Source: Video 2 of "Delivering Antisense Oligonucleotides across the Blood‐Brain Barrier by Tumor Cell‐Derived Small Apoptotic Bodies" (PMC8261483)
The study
The authors make small apoptotic bodies (membrane vesicles under 1000 nm shed by dying cells) from B16F10 mouse melanoma cells, load them with an antisense oligonucleotide (ASO) against TNF-α, inject them into mice, and test whether they can serve as carriers for brain delivery.

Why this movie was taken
It is the live-imaging part of the delivery tests. An anaesthetised mouse (C57BL/6J is the strain listed) is imaged by two-photon microscopy through thinned skull. Vessels are made visible by intravenous dextran (10 kD); the vesicles carry Cy5-labelled ASO, so the Cy5 signal reports the ASO cargo, not the vesicle membrane. Colours are not stated; green is presumably dextran and red/orange Cy5-ASO. The dose was 2.7 × 10⁹ vesicles with 3.5 µg ASO. Filming began 10 min after injection and lasted 20 min, one scan every 220 ms (the methods say 120 ms). Single panel; white arrows numbered 1 to 3 mark signals the authors followed. No clock or scale bar is visible in the two frames seen.

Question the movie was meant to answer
Where are the Cy5-ASO signals relative to the brain microvessels, and do they change position over time?

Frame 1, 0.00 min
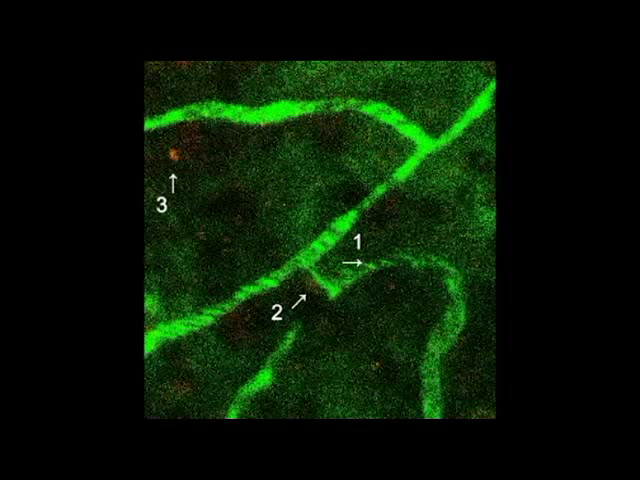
Cerebral capillaries carry blood through the cortex behind a barrier of endothelial cells sealed by tight junctions, wrapped by pericytes and astrocyte endfeet (none labelled here). Vesicles hundreds of nanometres wide cannot slip between these cells; to deliver ASO they would have to stick to the endothelium and be carried across it, or ride inside a cell that crosses. The experiment asks whether Cy5-ASO leaves the blood by any such route.

The capillary network is perfused: dextran fills the plasma of a branching main vessel and thinner side branches, and dark bands cross the main vessel where red cells, which exclude dextran, pass during the scan. Dextran stays concentrated in the lumens, so the barrier looks broadly intact, although the faint haze between vessels could be out-of-focus signal, noise or slight leakage of this small dextran. The dark rounded patches in the tissue are probably cell bodies.

About 10 minutes after injection, Cy5 is already present at several sites. Signal 1 is barely distinguishable on a thin branch, signal 2 is a diffuse patch against the wall near a branch point, and signal 3 is a compact spot in tissue apart from the nearest dextran-filled vessel. Signal 3 may have crossed before filming, but an out-of-plane capillary or autofluorescence could also explain it, as could free Cy5-ASO.

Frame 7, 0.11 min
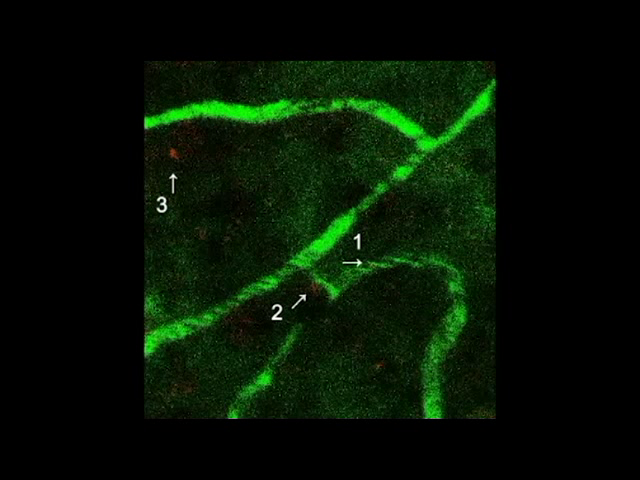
Blood keeps moving through these capillaries while the Cy5-ASO stays where it was. In the main vessel, the stretch crossed by dark bands is now filled evenly with dextran, while the part just below the upper branch point is broken into beads. Red cells have therefore been redistributed and plasma now occupies the gaps they left, although flow direction and speed cannot be read from this change.

Against that moving column, signals 2 and 3 keep essentially the same positions, and faint signal 1 remains on its thin branch. Cargo drifting freely in flowing plasma should have been carried off, so signals 2 and 3 are probably held: 2 on or in the vessel wall or a cell beside it, 3 in tissue or a stalled out-of-plane capillary. No crossing is visible.

The haze between vessels is weaker, which gives no support to progressive dextran leakage, though a focus or noise change could also lower it.

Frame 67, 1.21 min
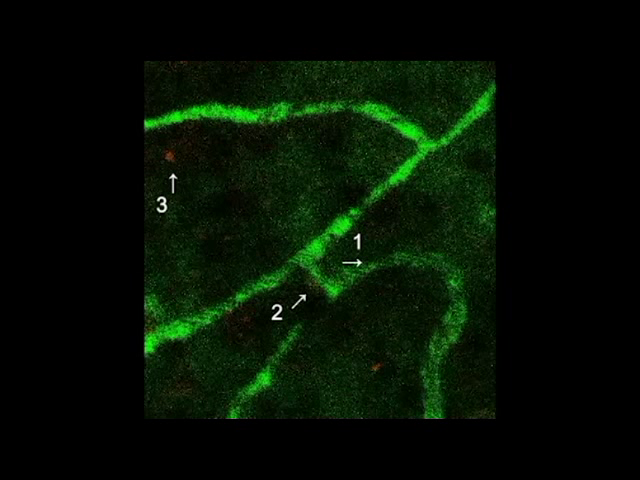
Blood is still passing through the capillaries, and no Cy5-ASO visibly crosses a vessel wall. The dextran column in the main vessel keeps being cut by changing dark gaps as red cells pass. The stretch below the upper branch point stays thin throughout, so this part is probably a narrower or slightly out-of-plane lumen as well as a place where red cells pass.

Signal 3 stays compact but creeps about a fifth of a capillary's width away from the main vessel, and the unmarked Cy5 spot in the tissue on the far side of the main vessel shifts slightly the same way. The vessels keep their positions along that direction, so sideways drift of the whole image does not explain it; local movement, or a small depth change through objects lying obliquely, could. Signal 2 persists against the wall but is fainter. Signal 1 comes and goes from one scan to the next, yet it returns to the same point on its branch while plasma and red cells move past, so this cargo is probably held at the wall rather than carried in the blood.

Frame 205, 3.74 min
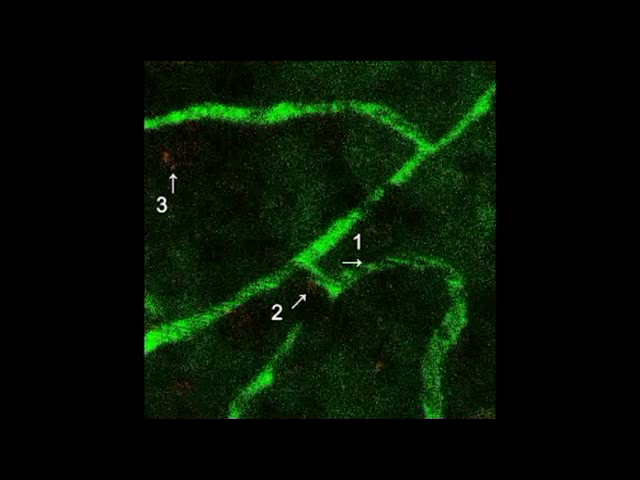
Red cells still pass through perfused capillaries, and the marked Cy5-ASO stays near its earlier sites, with no visible crossing. Below the upper branch point, dextran is now reduced to an isolated plasma plug between dark gaps, but this stretch refilled and broke up repeatedly over the interval. That fits red cells nearly filling a narrow lumen, rather than lasting constriction or blockage. In the thin branch near arrow 1, dextran also breaks into fine streaks, yet cargo 1 keeps recurring at its original point, faint but not swept along, as expected if it is attached to or inside the endothelium.

Signal 2 persists beside the short connecting branch, supporting cargo held on or beside the wall; its earlier dimming was not a steady loss. Signal 3 dims a little and continues to creep away from the main vessel, now about half a capillary width from where it started, and a faint second point shows near the arrow. The unmarked Cy5 spot does not follow it. Local movement, perhaps within cells, is possible, but a slow change of depth through an elongated object would look similar.

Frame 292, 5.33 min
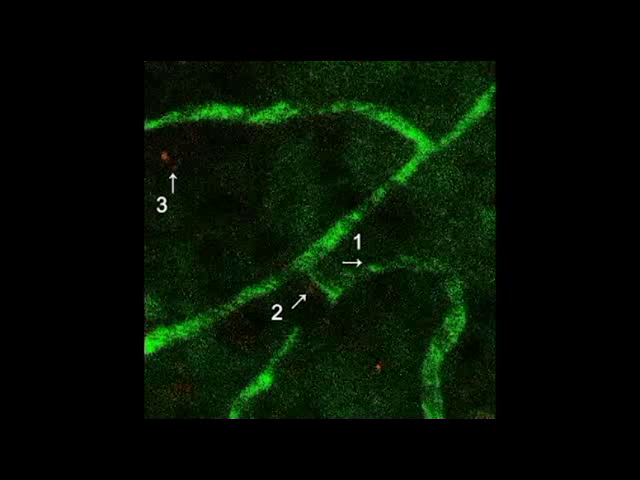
The Cy5-ASO cargo remains held at its sites while red cells keep passing, and still none visibly crosses a vessel wall. Signal 3, which had looked fainter and more diffuse, is again a compact bright core with a dimmer tail toward the arrow, so its earlier fading was not lasting dispersal or loss of cargo. The unmarked tissue spot also sharpens, but only at the end of the interval. Small focus changes or noise could explain both recoveries. Compact persistence would suit cargo clustered in a cell's endosomes or lysosomes, but lipofuscin-like granules look the same: in young mouse cortex they sit largely in lysosomes of microglia and also emit in the far red (PMC10624656).

Signal 2 stays faintly beside the connecting branch, which fits retention at the wall. Signal 1 still recurs at its first site on the thin branch, visible in some scans and not in others, with no progress along the vessel. Below the upper branch point, plasma reconnects across the earlier gap and breaks up again, supporting red-cell passage over blockage. Dextran looks dimmer at the end, but it was bright shortly before, so this is not steady clearance.

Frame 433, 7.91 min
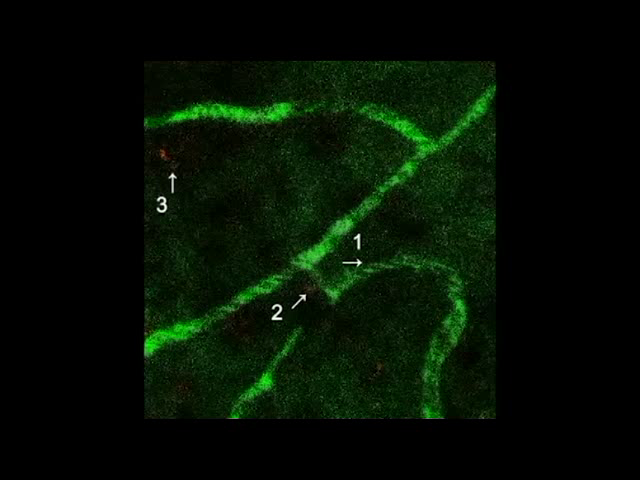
The red cells and plasma are redistributed again, while the Cy5-ASO shows no visible crossing. Plasma now forms an unbroken, thin column below the upper branch point, as expected if the earlier gaps were passing red cells. Along arrow 1's branch, dextran outlines two fine edges around a darker centre, probably a plasma sleeve around red cells. Cargo 1 is still faintly at its site early in the interval, then sinks into the noise of the branch by about 7 min without being seen to move off. The upper branch loses its dextran mid-course, refills and loses it again, so no lasting blockage is shown.

Signal 3 keeps a compact core as its tail fades, and its slow creep away from the arrow and the main vessel continues in the same direction, now about three quarters of a capillary width in all. A one-way course like this is more than wobble, although the movie cannot separate movement of a cell or its contents from a gradual change of depth. The unmarked tissue spot keeps its place until it fades at the end. Signal 2 persists faintly at the wall, still fitting retention.

Pale patches in the main vessel should not be read as Cy5 cargo arriving: they appear only at the end and could be a colour-compression effect.

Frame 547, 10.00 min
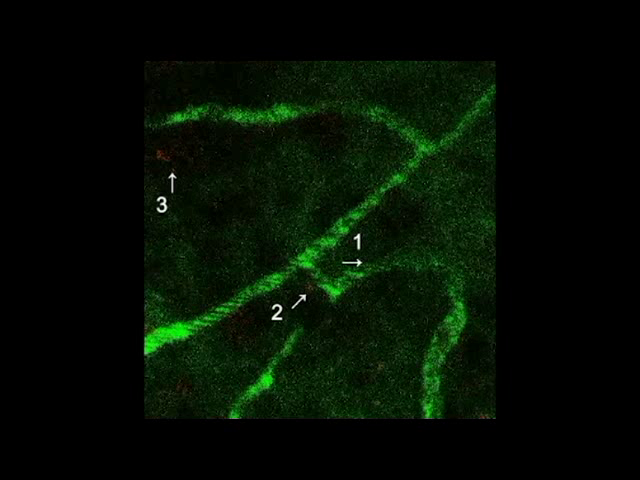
Red cells are now passing through the lower main vessel in a close, regular train: fine oblique dark stripes alternate with dextran-filled plasma, as expected when moving cells cross successive scan lines. Flow there is therefore brisk, though without scan direction or scale its speed cannot be read. Above the middle branch point, long plasma stretches break into shorter segments, and dextran in arrow 1's branch fades along its middle while staying bright near its origin. Both fit changing red-cell spacing, not lasting blockage.

The Cy5-ASO still makes no visible crossing. Signal 3 falls to about two thirds of its earlier brightness and the unmarked tissue spot to about half, while signal 2 hardly changes at the wall and signal 1 is undetectable. Two unconnected tissue sites fading together, beside a third that holds, suggest that this part of the tissue is slipping out of the focal plane rather than that cells are losing cargo; bleaching should also dim signal 2. Faint signal persists in several dark, probably cellular patches; autofluorescence or noise could explain it, and it does not clearly build up.

The pale patches in the main vessel were gone by the next moments, which further weakens any reading of them as arriving cargo.

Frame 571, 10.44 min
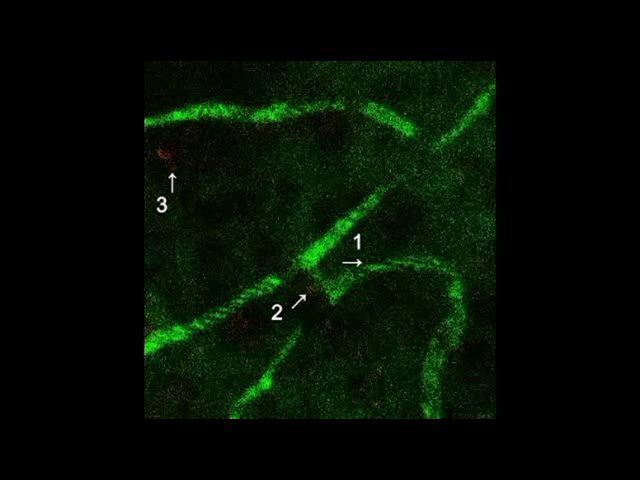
Red cells, or possibly a larger white cell, now displace plasma from the upper branch point. The main vessel first breaks into short plasma segments below that junction and partly refills; then the junction itself goes dark, leaving blunt dextran columns in the vessels that meet there. The junction held dextran until the final moment, so this is probably passing cells, not lasting blockage, though a plug cannot be excluded yet. Below the middle branch point, plasma thins and a gap opens, but oblique striping persists farther down, so cells are probably still moving there. Dextran again outlines both edges of arrow 1's branch, as expected for a plasma sleeve around red cells.

Signal 3 keeps its site and looks more compact in the last scan, but it has not regained the brightness it lost over the previous minutes, so it probably still lies partly out of focus. Signal 2 stays faintly beside the wall and signal 1 remains undetectable. The Cy5-ASO still shows no visible crossing, and neither persistent signal follows the changing blood column.

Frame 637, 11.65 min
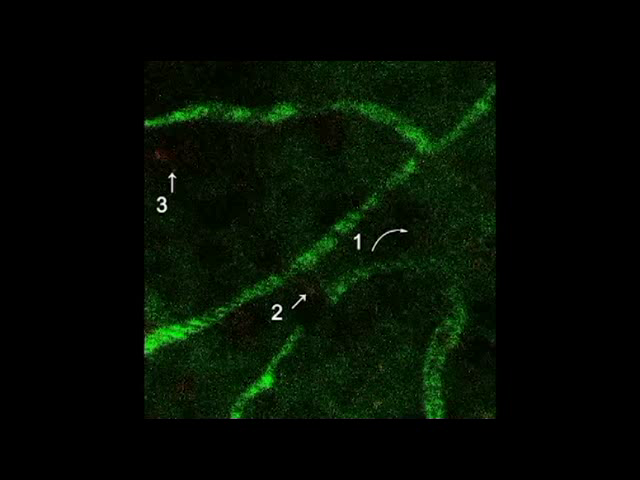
The upper branch point refilled with plasma by the next scan, within about 7 s, and held dextran through most of the interval, so the dark junction in my last note was passing cells, not a plug. Below it, the plasma beads keep changing length and spacing as red cells pass, and oblique striping persists in the lower main vessel. At the very end, the short connecting branch loses its dextran and arrow 1's branch fades along its length and around its bend. Red cells may be filling that path, though a focus shift or brief slowing could look similar.

The authors now replace arrow 1 with a curved one that bows over the tissue between this branch and the main vessel and ends about two capillary widths from the branch, presumably because they read cargo 1 as having left the vessel. I cannot confirm that: no Cy5 can be followed along the curve, and no compact spot lies at its tip. Signal 2 stays faintly in place even as the neighbouring lumen loses dextran, which favours retention at the wall over suspension in plasma. Signal 3 elongates slightly but keeps its site, still dimmer than at the start.

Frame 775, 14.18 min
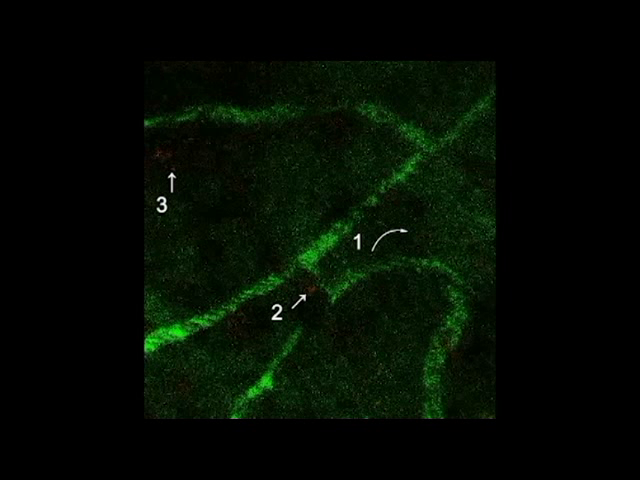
The optical section through this tissue is changing while red cells continue to pass through open capillaries. Dextran falls by about 40% in the upper branch and about a quarter between the two branch points, yet hardly changes in the lower main vessel. These vessels share the same plasma, so clearance cannot dim only some of them; a tilt or depth change of the tissue fits, and the pattern of dark cell-like patches between vessels shifts too. Bleaching in the scanned plane should likewise not spare one vessel. The connecting branch and arrow 1's branch soon regain dextran, so their earlier fading was not lasting blockage.

Signal 2 sharpens at the end into a compact spot beside the connecting branch. Its persistence through these changes of plasma and cells strengthens the case for cargo held at the wall or in an adjacent cell, though its brightening may only reflect focus. Signal 3 fades and spreads further at the same site, to less than half its early brightness, as expected if it is leaving the plane.

Faint Cy5 also lingers along the descending vessel beyond arrow 1's bend. It could be retained cargo, but no signal can be followed there from site 1. The Cy5-ASO still makes no visible crossing, and the curved arrow's path remains unconfirmed.

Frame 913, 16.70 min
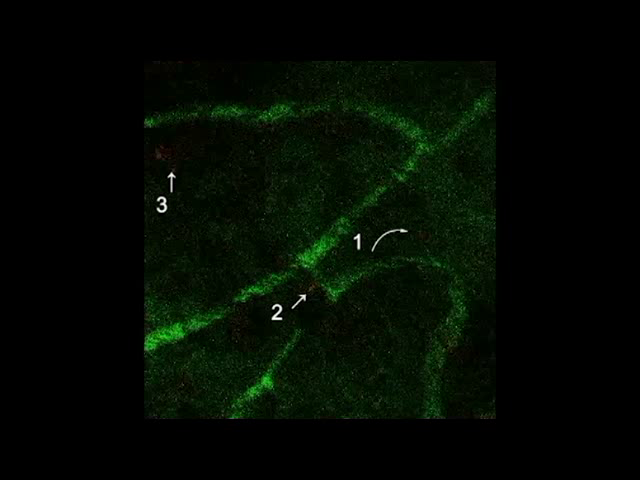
Blood keeps flowing, and two compact Cy5 spots emerge in the tissue. One lies just past the tip of arrow 1, between the main vessel and arrow 1's branch; the other, unmarked, lies outside the bend of that branch. Both become distinct at about the same time, within the first minute of the interval, then vary in strength, and neither changes position. The first is not the unmarked spot that faded earlier, which lay on the other side of arrow 1's branch. No Cy5 links either spot to a vessel, so cargo arriving from the blood is not shown. Two separated sites appearing together suggest deposits brought into view by the changing depth, although accumulation at fixed sites could look similar.

The curved arrow points toward the first spot, so the authors may mean movement of cargo 1 into tissue, which remains unconfirmed.

Plasma refills the upper branch, the connecting branch and arrow 1's branch, so none is lastingly blocked. Dextran now falls in the lower main vessel as well. Signal 2 stays at the wall and signal 3 keeps its site, which still favours retention.

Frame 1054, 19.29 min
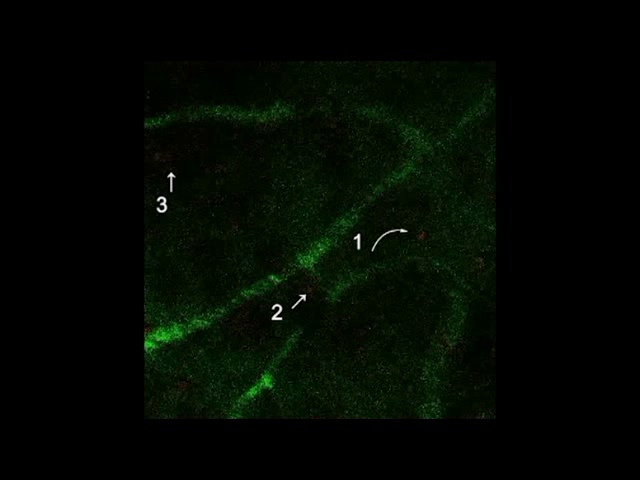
The two Cy5 spots in the tissue, one just past arrow 1's tip and one outside the bend of its branch, brighten without moving; beneath scan-to-scan flicker each roughly doubles over the interval. Over the same minutes signal 3 falls to less than half and almost disappears, and signal 2 weakens at the wall. Signals gained at some sites and lost at others are best explained by the tissue moving through the focal plane, which would reveal stationary deposits or autofluorescent cells and hide others. Bleaching can dim a spot but not brighten one. Build-up of ASO at the two new sites is not excluded, but no cargo can be followed to either from a capillary.

Dextran now dims in every vessel, by about a fifth in the lower main vessel and the descending vessel and up to a third in the connecting branch. A shared decline would fit clearance of this small dextran, which the kidneys filter readily, but bleaching and the depth change probably contribute, and the movie cannot separate them.

Plasma bridges the early gap below the upper branch point, while the upper branch breaks mid-course at the end, consistent with continuing red-cell passage.

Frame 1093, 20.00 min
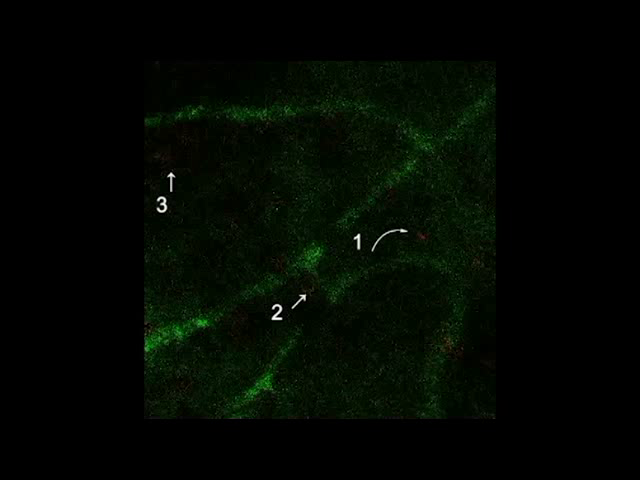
Red cells and plasma keep exchanging places in open capillaries, and filming ends without any Cy5-ASO visibly crossing a vessel wall. Plasma soon rejoins the upper branch, while the main vessel above the middle branch point opens, closes and reopens a gap, finally leaving a plasma plug at the junction. Dextran briefly brightens in the upper branch, then in the descending vessel, as red-cell spacing changes, but the average in every vessel ends slightly lower, so the shared decline continues beneath this flicker.

The spot past arrow 1 holds its place and is now at its brightest, and the second tissue spot outside the bend also persists. Faint Cy5 recurs along the edge of the descending vessel, possibly retained at its wall; it is no stronger than at the start and stands out because the dextran beside it has dimmed. Signal 2 persists weakly beside the connecting branch. Signal 3 leaves only diffuse traces, probably from defocus, with bleaching or noise possible.

Overall, the movie supports Cy5 retained beside vessels and possibly in tissue. Crossing before filming remains possible, but autofluorescence, out-of-plane capillaries and free ASO are not excluded.

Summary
Cortical capillaries carry plasma and red cells behind a sealed endothelium, so vesicle-borne ASO would have to be carried across it or ride in a crossing cell. Red cells exclude dextran, so their passage breaks plasma into plugs: an isolated plug below the upper branch point at 3.74 min, and close oblique stripes in the lower main vessel at 10.00 min. Distinct scans come about 6.6 s apart, and the pattern in every vessel is unrelated from one to the next. Even the dark junction at 10.44 min refilled by the next scan, so no lasting blockage was shown.

Cy5-ASO was already present at 0.00 min. Signal 1 recurred at one point on its branch until it sank into noise at about 7 min. Signal 2 persisted beside the connecting branch. Signal 3 crept a short way, faded from about 8 to 9 min and nearly vanished after 19 min. From about 14.5 min two stationary tissue spots emerged, one past arrow 1 and one outside that branch's bend, and both brightened.

Dextran dims in all vessels, but unevenly: until about 14 min the lower main vessel hardly changes while the upper branch falls by about two thirds. Together with changing tissue texture, this shows that the focal plane shifted. Clearance and bleaching may add to the later, shared decline. Tissue haze also falls, which argues against growing leakage.

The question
Partly answered. Cy5-ASO lies on a thin branch (signal 1, 0.00 to about 7 min), beside a capillary (signal 2, 0.00 to 20.00 min), in tissue apart from dextran-filled vessels (signal 3, 0.00 to about 19 min; the two later spots, about 14.5 to 20.00 min), and faintly along the descending vessel throughout.

Signals 1 and 2 stay put. Signal 3 moves about 0.8 of a vessel width in one direction, nearly two thirds of it by 3.74 min and the rest by about 9.5 min; nearby vessels do not follow, though a depth change through an oblique object remains possible. Signal 1's movement to the later spot is not shown: it fades about 7 min before that spot appears, and nothing links them. No crossing is visible. Earlier crossing, autofluorescence, out-of-plane capillaries and free ASO remain possible.

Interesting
1. Signal 2 stays beside the connecting branch while its lumen fills and empties of dextran, and signal 1 held its site for minutes in a flowing branch. The cargo may be bound to endothelium or taken up by a pericyte or perivascular macrophage. In other mice, transferrin-receptor-targeted liposomes also attached to capillary walls, but entered brain mainly at post-capillary venules, and particles placed outside capillaries stayed stationary (PMC8257611). I am moderately confident that the cargo is held, but not about which cell holds it. Labelled reporter mice, z-stacks and a free Cy5-ASO control would test this.

2. The spot past arrow 1 and the one outside the bend appear together as signal 3 disappears. They could be delivered cargo, but a focal shift revealing old deposits explains gain and loss at once, and lipofuscin-like granules occur in young mouse cortex (PMC10624656). Confidence in the focal shift is moderate; in what the spots are, low. A pre-injection baseline and repeated z-stacks, with vesicle membrane and ASO labelled separately, would distinguish arrival from unmasking.

3. The stretch below the upper branch point is repeatedly filled by red cells and looks narrow. It may be a site of local flow resistance, perhaps set by a pericyte. Confidence is moderate for narrowness, low for pericytes. Faster line scans in pericyte-reporter mice, before and after vesicle injection, would test both this and any vesicle effect.

